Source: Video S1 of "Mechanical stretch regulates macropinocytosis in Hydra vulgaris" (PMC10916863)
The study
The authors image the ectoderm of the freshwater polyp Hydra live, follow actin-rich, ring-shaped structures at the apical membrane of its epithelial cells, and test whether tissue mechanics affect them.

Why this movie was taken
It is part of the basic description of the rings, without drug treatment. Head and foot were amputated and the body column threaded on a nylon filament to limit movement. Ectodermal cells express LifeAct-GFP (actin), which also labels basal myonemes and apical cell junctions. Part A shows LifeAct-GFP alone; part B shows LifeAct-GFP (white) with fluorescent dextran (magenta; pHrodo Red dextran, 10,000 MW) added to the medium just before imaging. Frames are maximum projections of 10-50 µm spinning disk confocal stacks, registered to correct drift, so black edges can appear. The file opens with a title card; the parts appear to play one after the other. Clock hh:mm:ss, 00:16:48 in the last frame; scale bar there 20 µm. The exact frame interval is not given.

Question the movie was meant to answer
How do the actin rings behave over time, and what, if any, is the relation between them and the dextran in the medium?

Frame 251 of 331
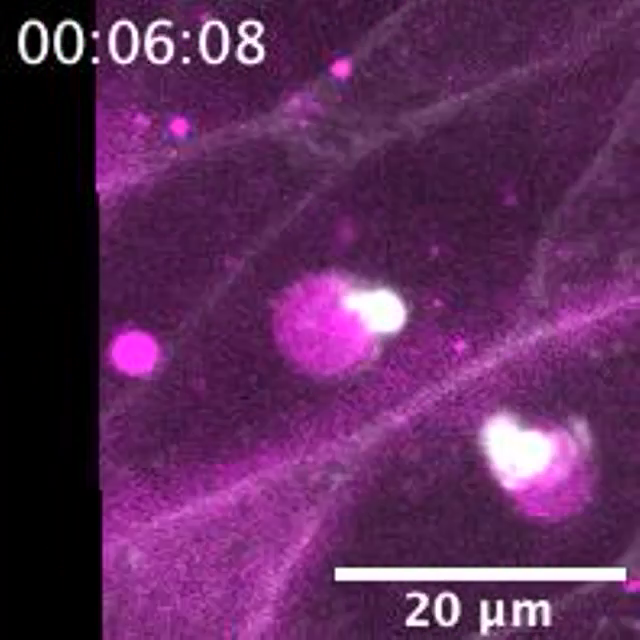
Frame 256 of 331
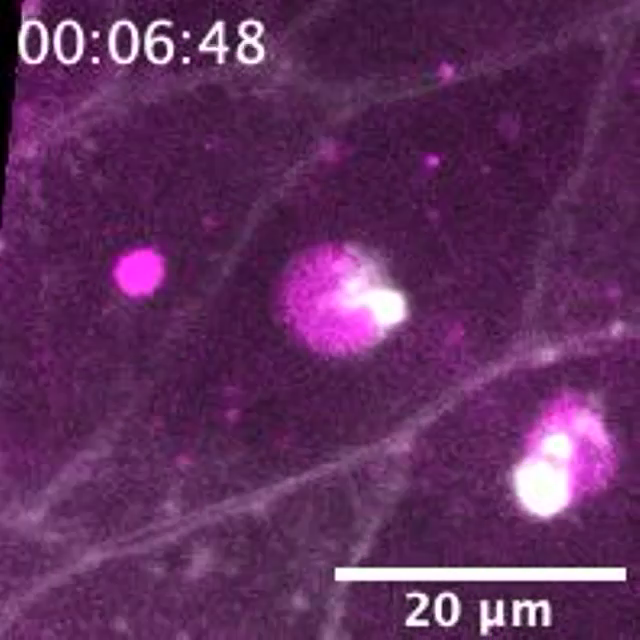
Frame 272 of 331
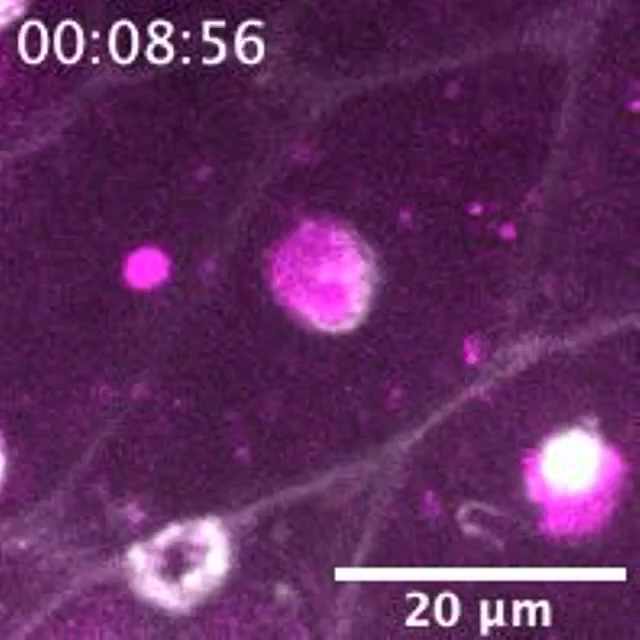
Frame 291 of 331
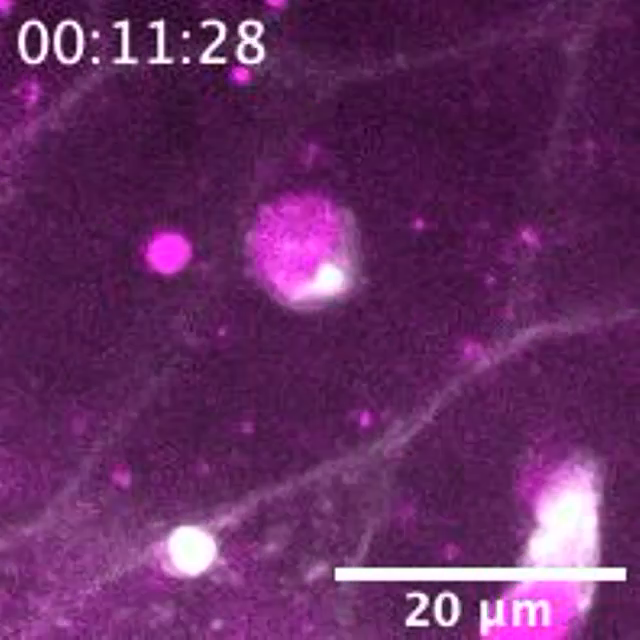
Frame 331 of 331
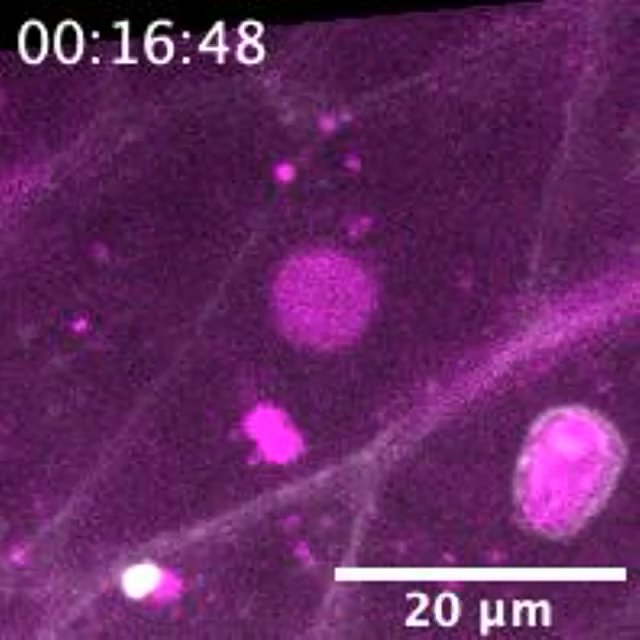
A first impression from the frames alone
Closed dextran vesicles are recoated with actin in repeated cycles, deformed and stripped again. The frames show LifeAct-GFP returning to dextran compartments whose closing actin had largely gone. The neighbour peaks near 8:32 and 11:12 and carries a new coat at 16:48. The central vesicle gains a patch from about 10:00, is half covered and angular at 12:56-14:16, and is bare by 15:28. The background describes rings and uptake, not repeated actin on the vesicle afterwards. From other cells, actin can squeeze macropinosomes inward or flash on phagosomes. By inference, Hydra macropinosomes may be excitable platforms for actin assembly. The two vesicles are out of phase, which argues against a tissue-wide trigger or focus change.

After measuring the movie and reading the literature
One swallowed fluid droplet regains actin coat
In Hydra skin, one of two large swallowed fluid droplets lost its actin coat, stayed bare for about three minutes and then began to gain a new one, while the other kept part of its coat, gained a stronger one late and then became bare.

Hydra ectodermal cells swallow medium through actin-ringed cups. Does actin return to the droplet afterwards? In one of two large droplets it appears to. 'Repeated cycles, stripped again' is not shown: no droplet completes coat, bare, coat, bare. The tests that would settle it (depth views, dextran washout, actin inhibition after closure) cannot be run on this file.

The neighbour is the one bare-to-coated case. Its actin peaks near 8:32 and 11:12, but about half its outline and a saturated blob remain between these peaks, so this is fluctuation, not stripping. Actin then collapses: from about 12:30 to 14:40 no rim is detected while the dextran body stays visible. Puncta appear from about 14:00. The rim is within control noise until 15:44 and clearly above it by 16:16, reaching the whole outline at 16:48, the last frame. A nearby dense dextran vesicle stays flat, which argues against bleaching and display changes, although it was not matched in frame 331.

Some measurements count against a simple reading. As actin returns, the neighbour's dextran brightens and its area grows. A depth change, acidification or signal overlap could contribute, and there is no sign of squeezing in that event.

The central droplet is different. It keeps some of its first coat until a stronger late wave covers it at about 13:20-14:30. Its projected area falls from about 53 to 37 square micrometres and its outline becomes angular. At 14:48-15:04 the fading shell lies up to 3.3 micrometres from the dextran, as though the droplet slid out; channel timing may contribute. It is then round and bare. This resembles RPE1 macropinosomes that look squeezed, shed actin and become round, and can be read as prolonged closure and escape.

The paper describes rings that constrict and disappear, and droplets that persist. Figure 1E takes frames from this field at 5:04 and 15:28 and omits the interval. I found no mention of later actin in the passages read. Other movies opened have no dextran.

Repeated actin flashes are known on Cryptococcus phagosomes; that paper states they are not seen on dextran phagosomes. What remains new is one apparent recoat of a fluid-filled compartment in Hydra. That macropinosomes are excitable platforms, or that actin squeezes them, is untested. The deciding experiment is longer 3D imaging with a membrane marker and dextran washout before the bare interval.

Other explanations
1. Prolonged first closure, late scission or escape through cortical actin: about 60% for the central vesicle and for the neighbour's first two peaks; about 20% for the 15:12-16:48 return. For: neither compartment is bare before about 12:00 (neighbour) or 15:04 (central); the shell slides off; the neighbour is hourglass-shaped as actin leaves. Against: a full rim after a bare interval.

2. New apical cup over a deeper vesicle, about 15% for the return. For: maximum projection, frequent cups, simultaneous growth of the outline. Against: rim follows the dextran outline; no ring-expansion stage seen.

3. Compartment still open or re-opened, about 10%. For: sealing never tested; dextran signal changes. Against: bounded body for minutes without a visible ring or neck.

4. Artefact, about 5%: focus, depth, bleaching, saturation, wrong vesicle. Control flat, but it cannot report depth changes of the neighbour alone. Saturation limits peak heights. Sequential channel capture during motion may contribute to the 14:48-15:04 offset; the control's green may be display bleed and cannot exclude this.

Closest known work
- PMC2920849 (passages opened), nearest for the recoat: Cryptococcus phagosomes in macrophages. Same: actin repeatedly assembles and disassembles on an internal compartment, from several sites into a cage. Different: pathogen cargo, macrophages, 18 h imaging; it states flashes are never observed on phagosomes containing dextran. It cites Yam & Theriot 2004 (Listeria) and Liebl & Griffiths 2009 (latex beads), not opened.
- PMC8590015 (passages opened), nearest for the central vesicle: RPE1 macropinosomes carry dense actin, look squeezed, shed it and become round. Different: one transient actin peak in the passages read, no recoat.
- PMC9203271 (abstract): macropinosome shrinkage by ion flux, an alternative for area loss.
- PMC6700138 (abstract): compressive actin coats on exocytic vesicles.
- PMC6304743 and PMC5576072 (abstracts): macropinocytosis review; LifeAct-GFP Hydra buds.
Left as new: one apparent actin recoat of a fluid-filled compartment in Hydra.

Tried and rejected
First automated neighbour track merged with the scale bar (frames 287-308); repeated with the overlay masked. Neighbour areas where it touches the bar are approximate, and red-based masks include actin. Dextran in actin-poor pixels is confounded by pHrodo pH response, actin overlap and depth, so no volume claim is made; its rise in the neighbour counts against a simple reading. Registration of the S2 DMSO panel to find recurrent actin failed because of jumps and focus shifts. Offsets after frame 318 are meaningless because almost no actin remains.

